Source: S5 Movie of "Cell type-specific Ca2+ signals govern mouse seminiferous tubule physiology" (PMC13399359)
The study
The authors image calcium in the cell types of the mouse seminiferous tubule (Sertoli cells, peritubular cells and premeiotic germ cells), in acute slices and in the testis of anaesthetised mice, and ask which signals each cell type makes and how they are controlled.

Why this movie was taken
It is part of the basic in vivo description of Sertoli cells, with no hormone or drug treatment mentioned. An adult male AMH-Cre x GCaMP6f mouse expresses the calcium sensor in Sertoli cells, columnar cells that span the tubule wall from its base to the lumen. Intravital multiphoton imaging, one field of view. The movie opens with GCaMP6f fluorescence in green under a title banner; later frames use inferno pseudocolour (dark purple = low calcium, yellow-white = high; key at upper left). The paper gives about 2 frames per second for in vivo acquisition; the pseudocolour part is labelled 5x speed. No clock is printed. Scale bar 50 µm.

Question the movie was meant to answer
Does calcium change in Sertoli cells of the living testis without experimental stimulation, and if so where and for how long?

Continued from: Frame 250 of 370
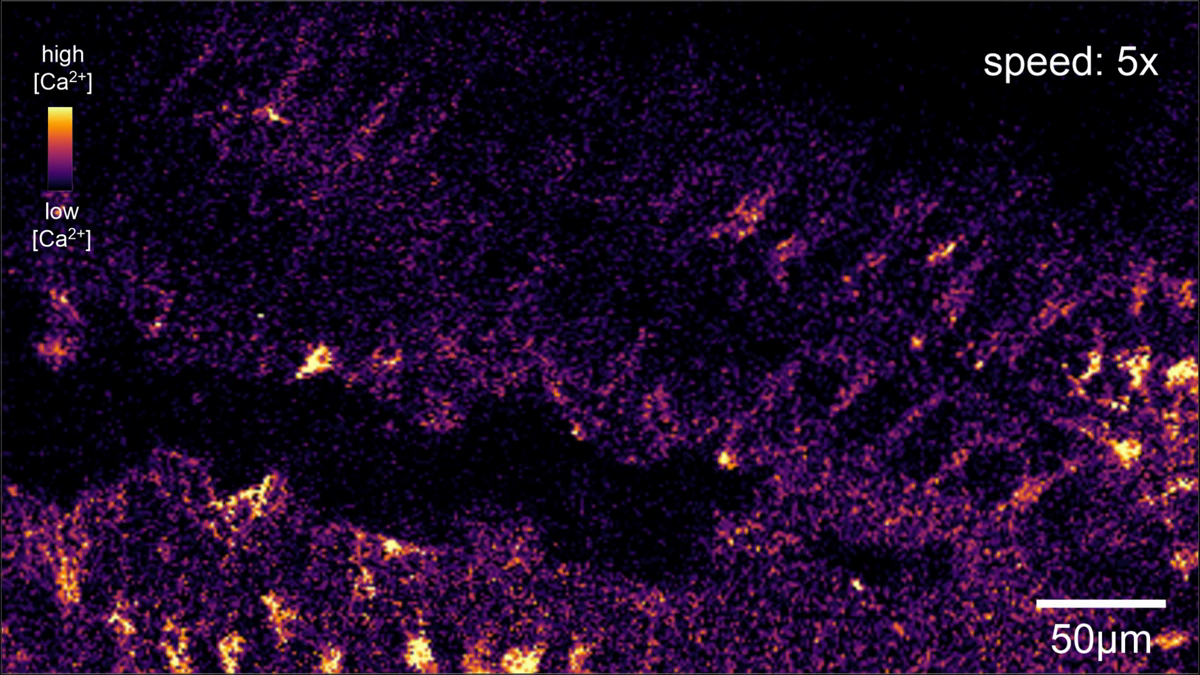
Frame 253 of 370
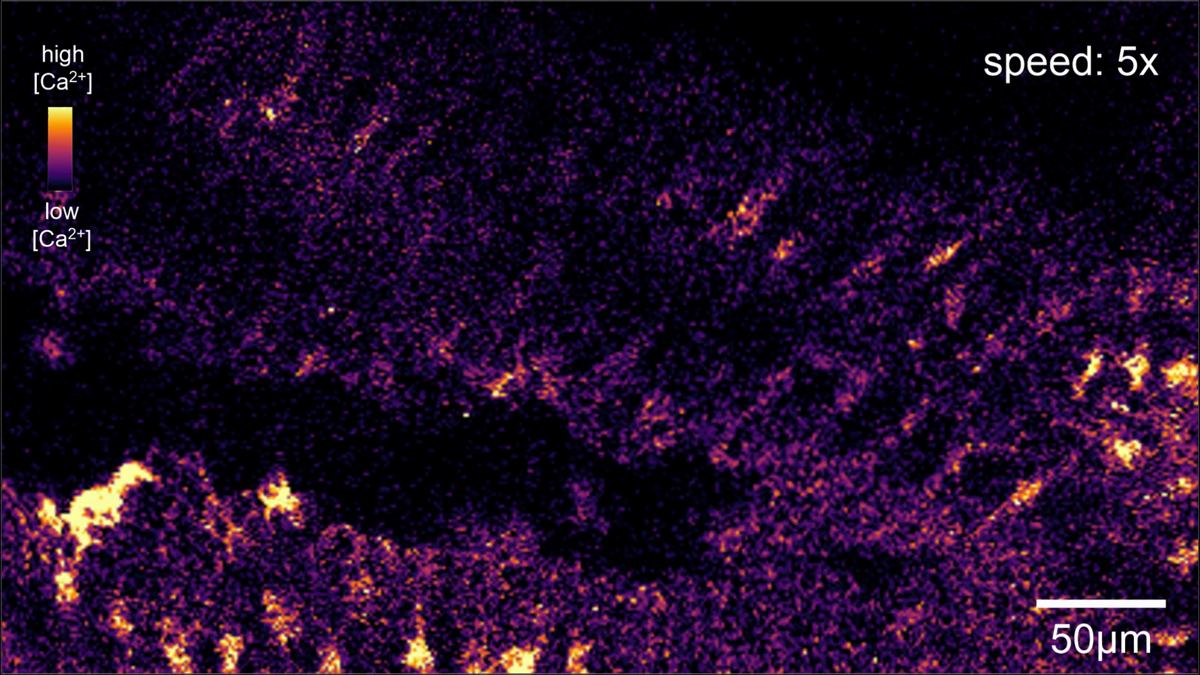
A new calcium transient is spreading through Sertoli cytoplasm along the lower lumen border. One spot about 10 µm wide ignites at frame 252, and a frame later high calcium covers roughly 40 µm, mostly along the border but also a little toward the base. That is some 30 µm in about 0.5 s on the assumed timing, fast enough to suggest regenerative release or nearly simultaneous firing of adjoining processes. Its lobed outline again fits sheets moulded around germ cells.

The slower meshwork nearby largely fades by frame 251, then its far edge brightens again into a compact patch, so one small region can signal twice within about a second, unless a neighbouring process has taken over.

Near the narrow end, a small signal appears beyond the visible border at frame 251 and is faint by 253. It is probably a thin apical process too dim to see at rest, though drifting luminal material is possible. The opposite spot decays over two frames, while deep sites hold steady.

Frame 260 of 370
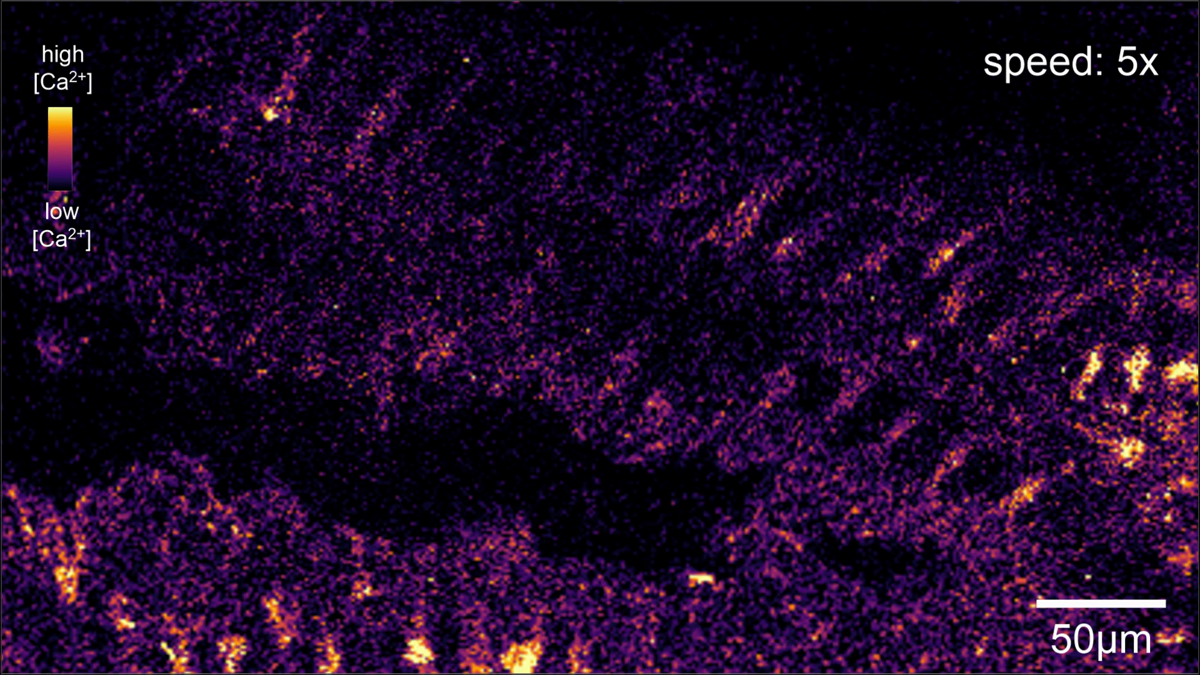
The large Sertoli transient on the lower lumen border is over within about 2.5 s of ignition (on the assumed timing), and it clears unevenly. The border portion stays intense through frame 254, then breaks up at 255, when a strand running some 30 to 40 µm toward the base is still bright; by 257 both are faint. Calcium probably reached this strand, perhaps a trunk or sheet, slightly later, or is removed from it more slowly. A spot at its deep end stays bright to 260, as it was before, so it may be steady fluorescence.

Across the lumen, a small site becomes a two-lobed signal about 35 µm wide at 254. A second spot follows roughly 50 µm along, then a third flares between them, an order that argues against one steadily advancing wave. All have faded by 260, another near-lull. Near the narrow end, a compact spot now flares close to one that flashed at 254, so this neighbourhood can probably signal again within about 3 s.

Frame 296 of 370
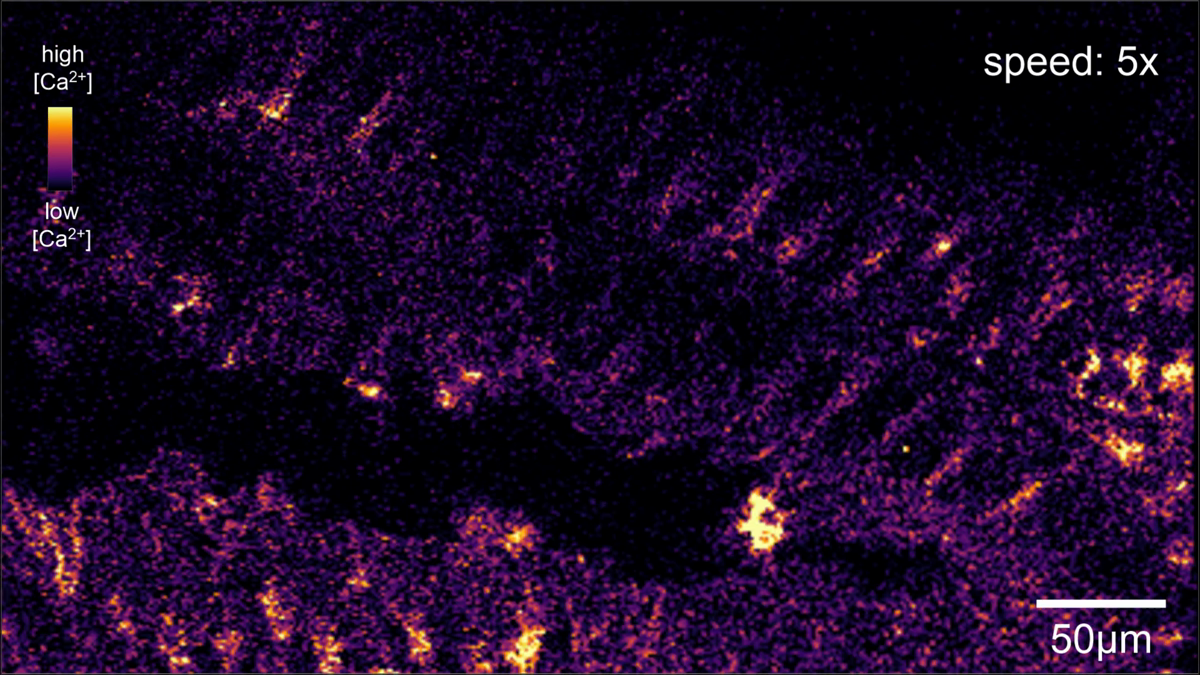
Adluminal Sertoli processes keep signalling without synchrony for a further 18 s or so (on the assumed timing), and some places fire again. On the lower border, a spot at frame 268 becomes by 270 a network about 30 µm wide that outlines several round profiles, probably Sertoli sheets between germ cells, then shrinks to an arc and remnants by 272. On the upper border, a 20 µm patch enclosing a dark profile is bright at 266; a ring lights about 12 µm away at 271, and a compact signal appears within 10 µm of the first site at 290, so this process, or a close neighbour, can probably fire repeatedly. A column reaching some 30 µm into the epithelium at 278 is absent by 284.

At the narrow end, a small signal at 290 and 291 goes dark before an intense one over 20 µm wide ignites close by at 295, so renewed firing is likelier than spread.

Farther along the lower border, a two-lobed patch brightens slowly from about frame 280, while deep sites in the same epithelium dim and that wall creeps 2 to 3 µm toward the lumen. Movement through focus explains this better than sustained calcium. The neighbouring tubule shows no comparable transients at its own lumen border.

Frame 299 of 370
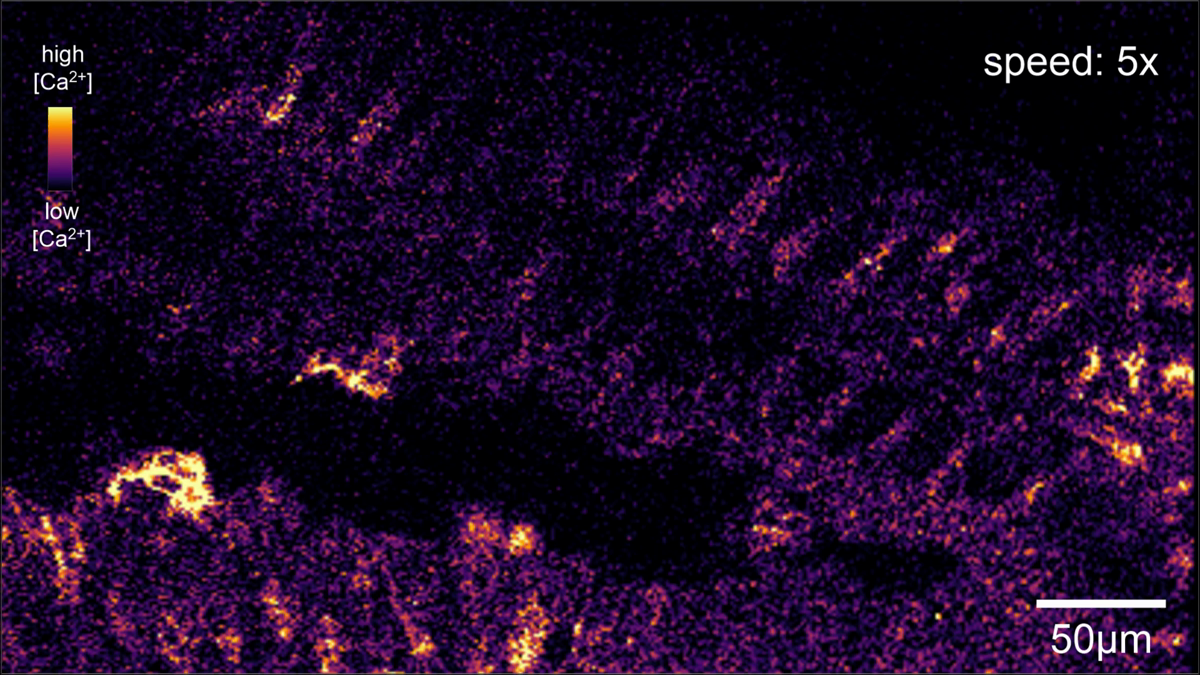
Two Sertoli regions facing each other across the lumen now build from a point into a network, while a third shuts down. On the upper border, a spot about 12 µm wide curls into a ring, then at frame 298 calcium fills some 40 µm, both along the lumen and into the epithelium; a frame later the inward branch fades first. On the lower border, a spot appears at 297 and becomes an 18 µm ring. By 299, a 40 µm arch joins it to a second focus that had lit at 298, so calcium probably spread from two points within one sheet, or adjoining sheets fired together.

The intense signal at the narrow end opens into a ring around a dark core and is faint within about 1.5 s (on the assumed timing). Such rings probably mark cytoplasm around spermatids or residual bodies. The two-lobed lower-border patch stays bright in every frame, but deep sites in that epithelium are now nearly a third dimmer than around frame 250 and the wall sits roughly 2 to 4 µm nearer the lumen. Both probably reflect a shifted focal plane, so the patch is weak evidence for sustained calcium. The spots around the interstitial wedge, where the tissue has not moved, stay bright.

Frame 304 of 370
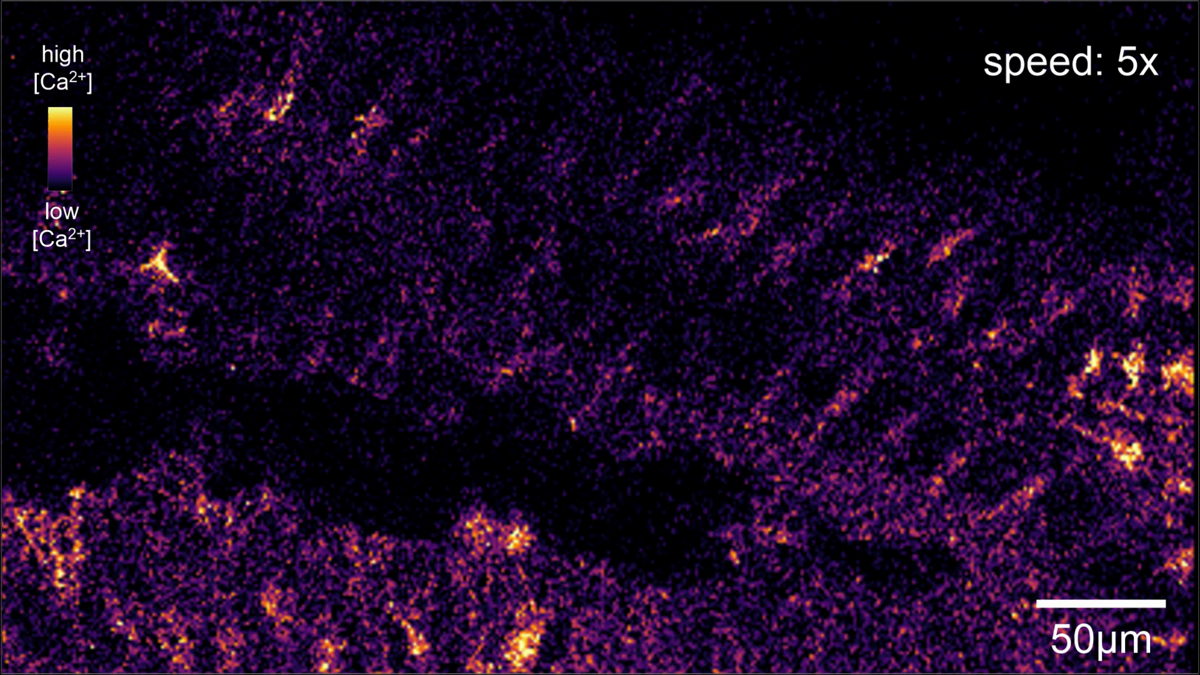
Sertoli calcium signals now step from the lumen toward the base. On the upper border, a thin crescent lights the luminal edge at frame 300 and thickens. By 302 it encloses a dark core, then fades at the lumen first while its deeper side stays bright. A three-armed signal appears deeper at 303 and peaks at 304, some 35 µm from the start, an apparent 15–20 µm/s on the assumed timing. The cytoplasm between the two stays dim, so calcium may have crossed a process too thin or too far out of focus to see, by regenerative store release, or a neighbouring domain fired in sequence. The three arms are probably Sertoli cytoplasm filling the corner where three germ cells meet.

Meanwhile, the 40 µm arch opposite breaks into a meshwork and is nearly clear by 303, lingering longest at one foot. The other large signal retreats to a thin line along the lumen before fading, so some processes clear from their deeper part first, others from the luminal edge. The two-lobed lower-border patch stays bright while deep sites in the same epithelium remain dimmed, which fits the same shift in focus; sites around the interstitial wedge hold.

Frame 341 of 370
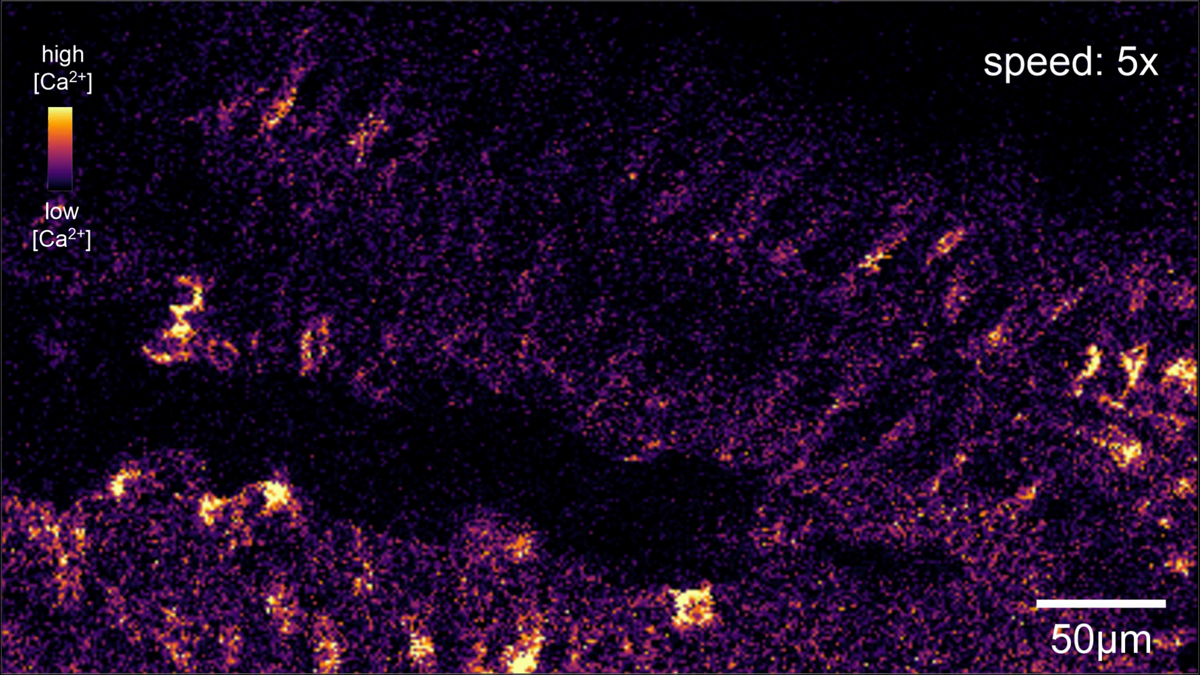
Sertoli cells reuse particular adluminal domains, falling quiet for seconds and then signalling from much the same place. On the upper border, a branched patch about 20 µm wide is bright at frame 310 and gone by 316. A spot at the luminal edge below it lights at 337, and by 341 calcium has extended 10 to 15 µm inward as a ring at nearly the patch's site, about 15 s later on the assumed timing. Where calcium stepped toward the base around frames 300 to 304, a zigzag column about 30 µm long now appears, with ring-like outlines beside its foot, as if sheets around several germ cells share the signal.

After near-lulls around 308, 314 and 322, activity clusters again. Four lower-border foci are bright together at 341: two adjoining ones grew from a single branched signal that began at 337, one of them at a site that flashed at 323, and another is a ring nearly 20 µm wide near the narrow end. A shared trigger or chance overlap could explain the grouping.

The two-lobed lower-border patch brightens until about 318 and then weakens as the displaced wall begins to drift back, so its slow rise and fall is probably movement through focus rather than one long calcium elevation.

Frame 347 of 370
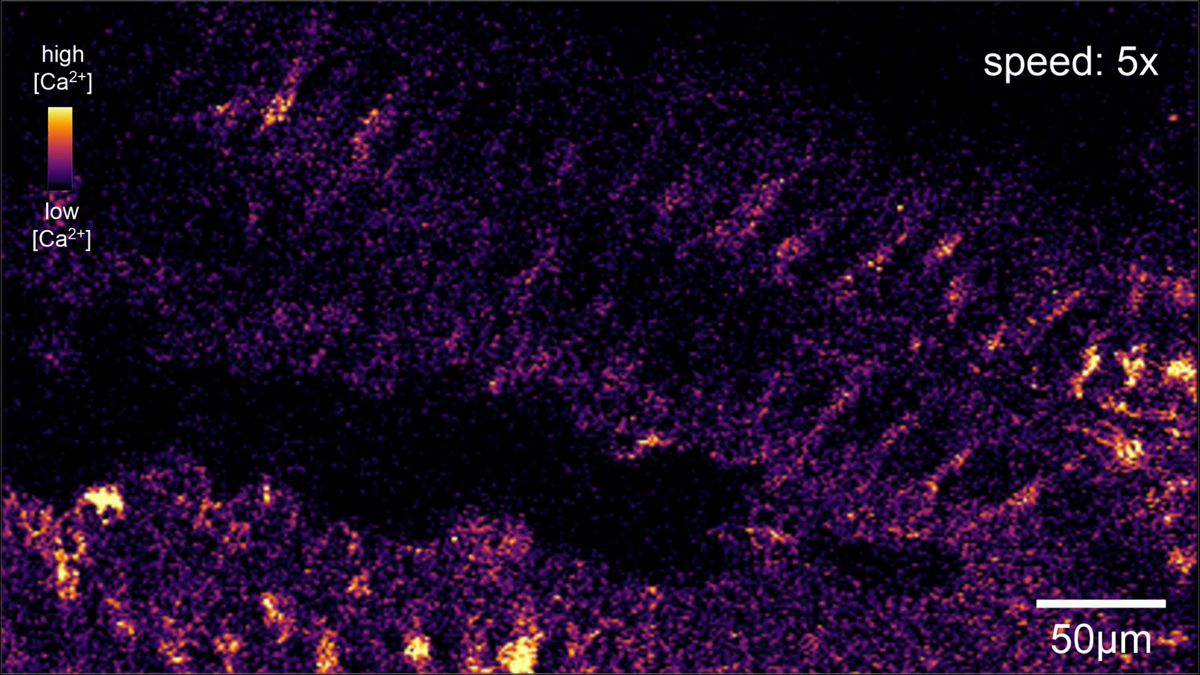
The adluminal Sertoli processes clear one active cluster, fall into another near-lull by frame 346, and then one fires again. The lower-border foci switch off separately: the middle one and the ring near the narrow end are nearly gone by 343, while the strongest holds until then and fades within the next frame. Each domain therefore appears to handle its own calcium, although a common trigger could still have started them.

On the upper border, the zigzag column dissolves into loops and clears by 344. The ring beside it peaks later, at 342, and lingers longest at its deeper end, so the two are probably separate events. A spot 10 to 15 µm wide farther along lasts from 343 to 345, about 1.5 s on the assumed timing, at a site that was also bright at 316.

At 347 an intense patch about 15 µm wide appears in one frame on the lower border, within about 10 µm of a focus that had faded by 344. That suggests local reuse within about 2 s, though an adjoining process could be responsible. The two-lobed lower-border patch has sunk into the surrounding meshwork while deep sites in the same epithelium regain brightness, which again favours a return of focus over calcium removal.

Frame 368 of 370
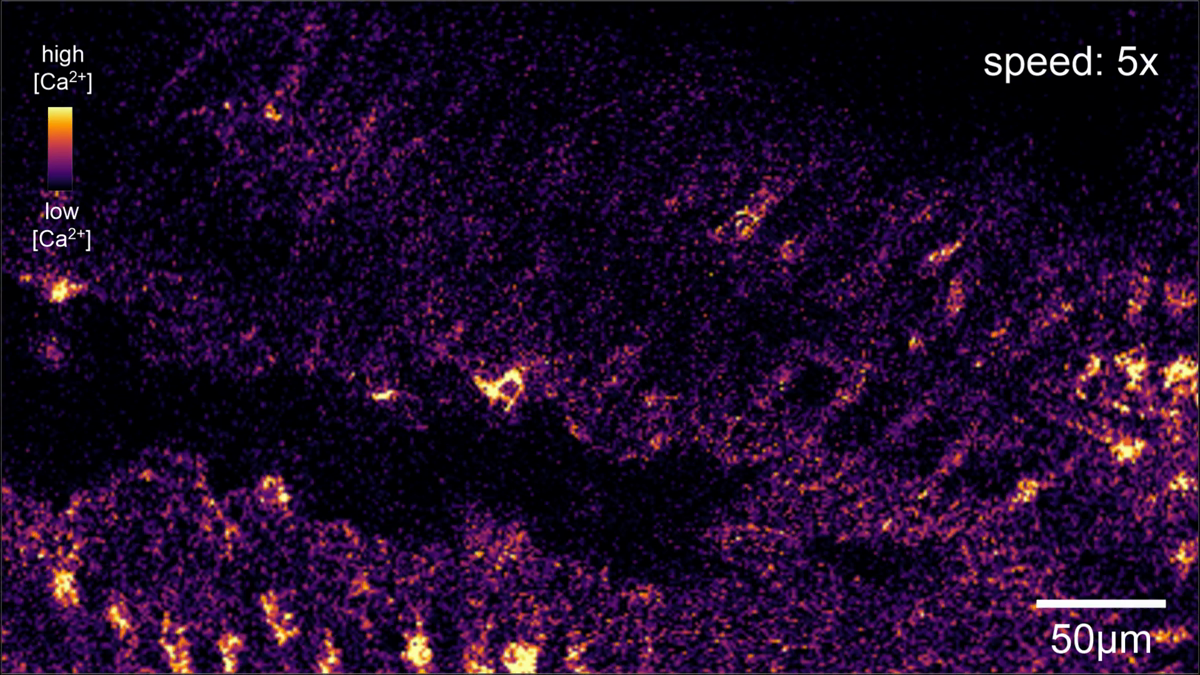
Sertoli cells keep alternating near-silence with brief, local calcium rises as the recording nears its end, without added stimulus. The lower-border patch grows into an arch about 25 µm wide at frame 349 and is gone by 351, and a 20 µm patch near the upper border is bright at 354 and absent by 357. At 361, a branched network about 35 µm wide lights beside the spent lower-border focus, probably in adjoining sheets, while a compact site fires across the lumen. Both are dark at 357 and 365, so each lasts less than about 4 s on the assumed timing. Where the two-lobed patch had been, an 18 µm signal comes and goes between 361 and 364, so that stretch makes ordinary brief transients too.

Local reuse recurs: a thin signal at 368 lies within about 10 µm of that compact site. A strand on a lower-border bulge at 365 is followed by a broader signal there, and a new 20 µm ring on the upper border probably outlines cytoplasm around a germ cell or residual body.

Deep sites in the lower epithelium have regained most of their earlier brightness, but slowly and together, so no clear basal transient has emerged. The brief signals mostly belong to adluminal processes, some extending inward; their trigger and function remain unresolved.

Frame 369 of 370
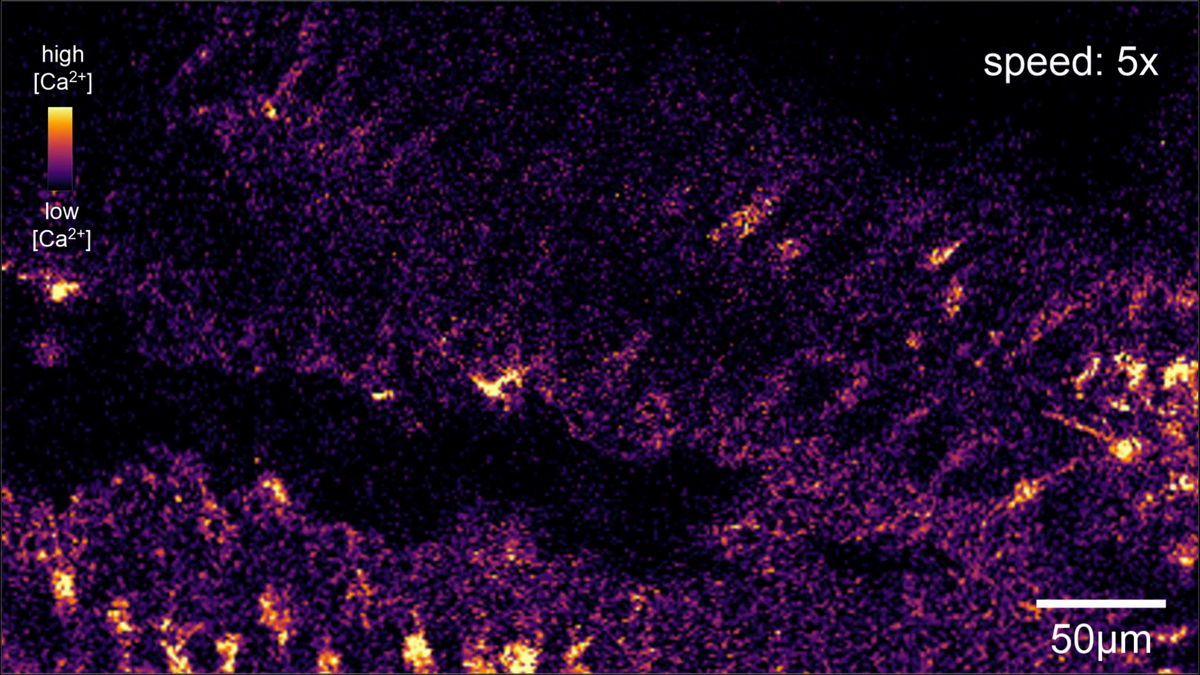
The Sertoli cytoplasm that formed the ring on the upper border is losing calcium piece by piece. Within one frame, about 0.5 s on the assumed timing, the lumen-facing arm that closed the ring fades to a speck, while the rest stays intense as a forked patch still about 20 µm across. Clearance or the end of release probably comes sooner in that thin arm, though a slight focus shift could also hide it. The thin signal nearby and the broader one on the lower-border bulge both hold, so neighbouring domains are at different phases when the record ends.

Near the interstitial wedge, a straight strand about 30 µm long runs to a persistent bright spot. It has been there since the recording began and is no brighter now than in many earlier frames, so it is a lasting structure, perhaps an interstitial cell's process or a Sertoli trunk, and not a calcium rise.

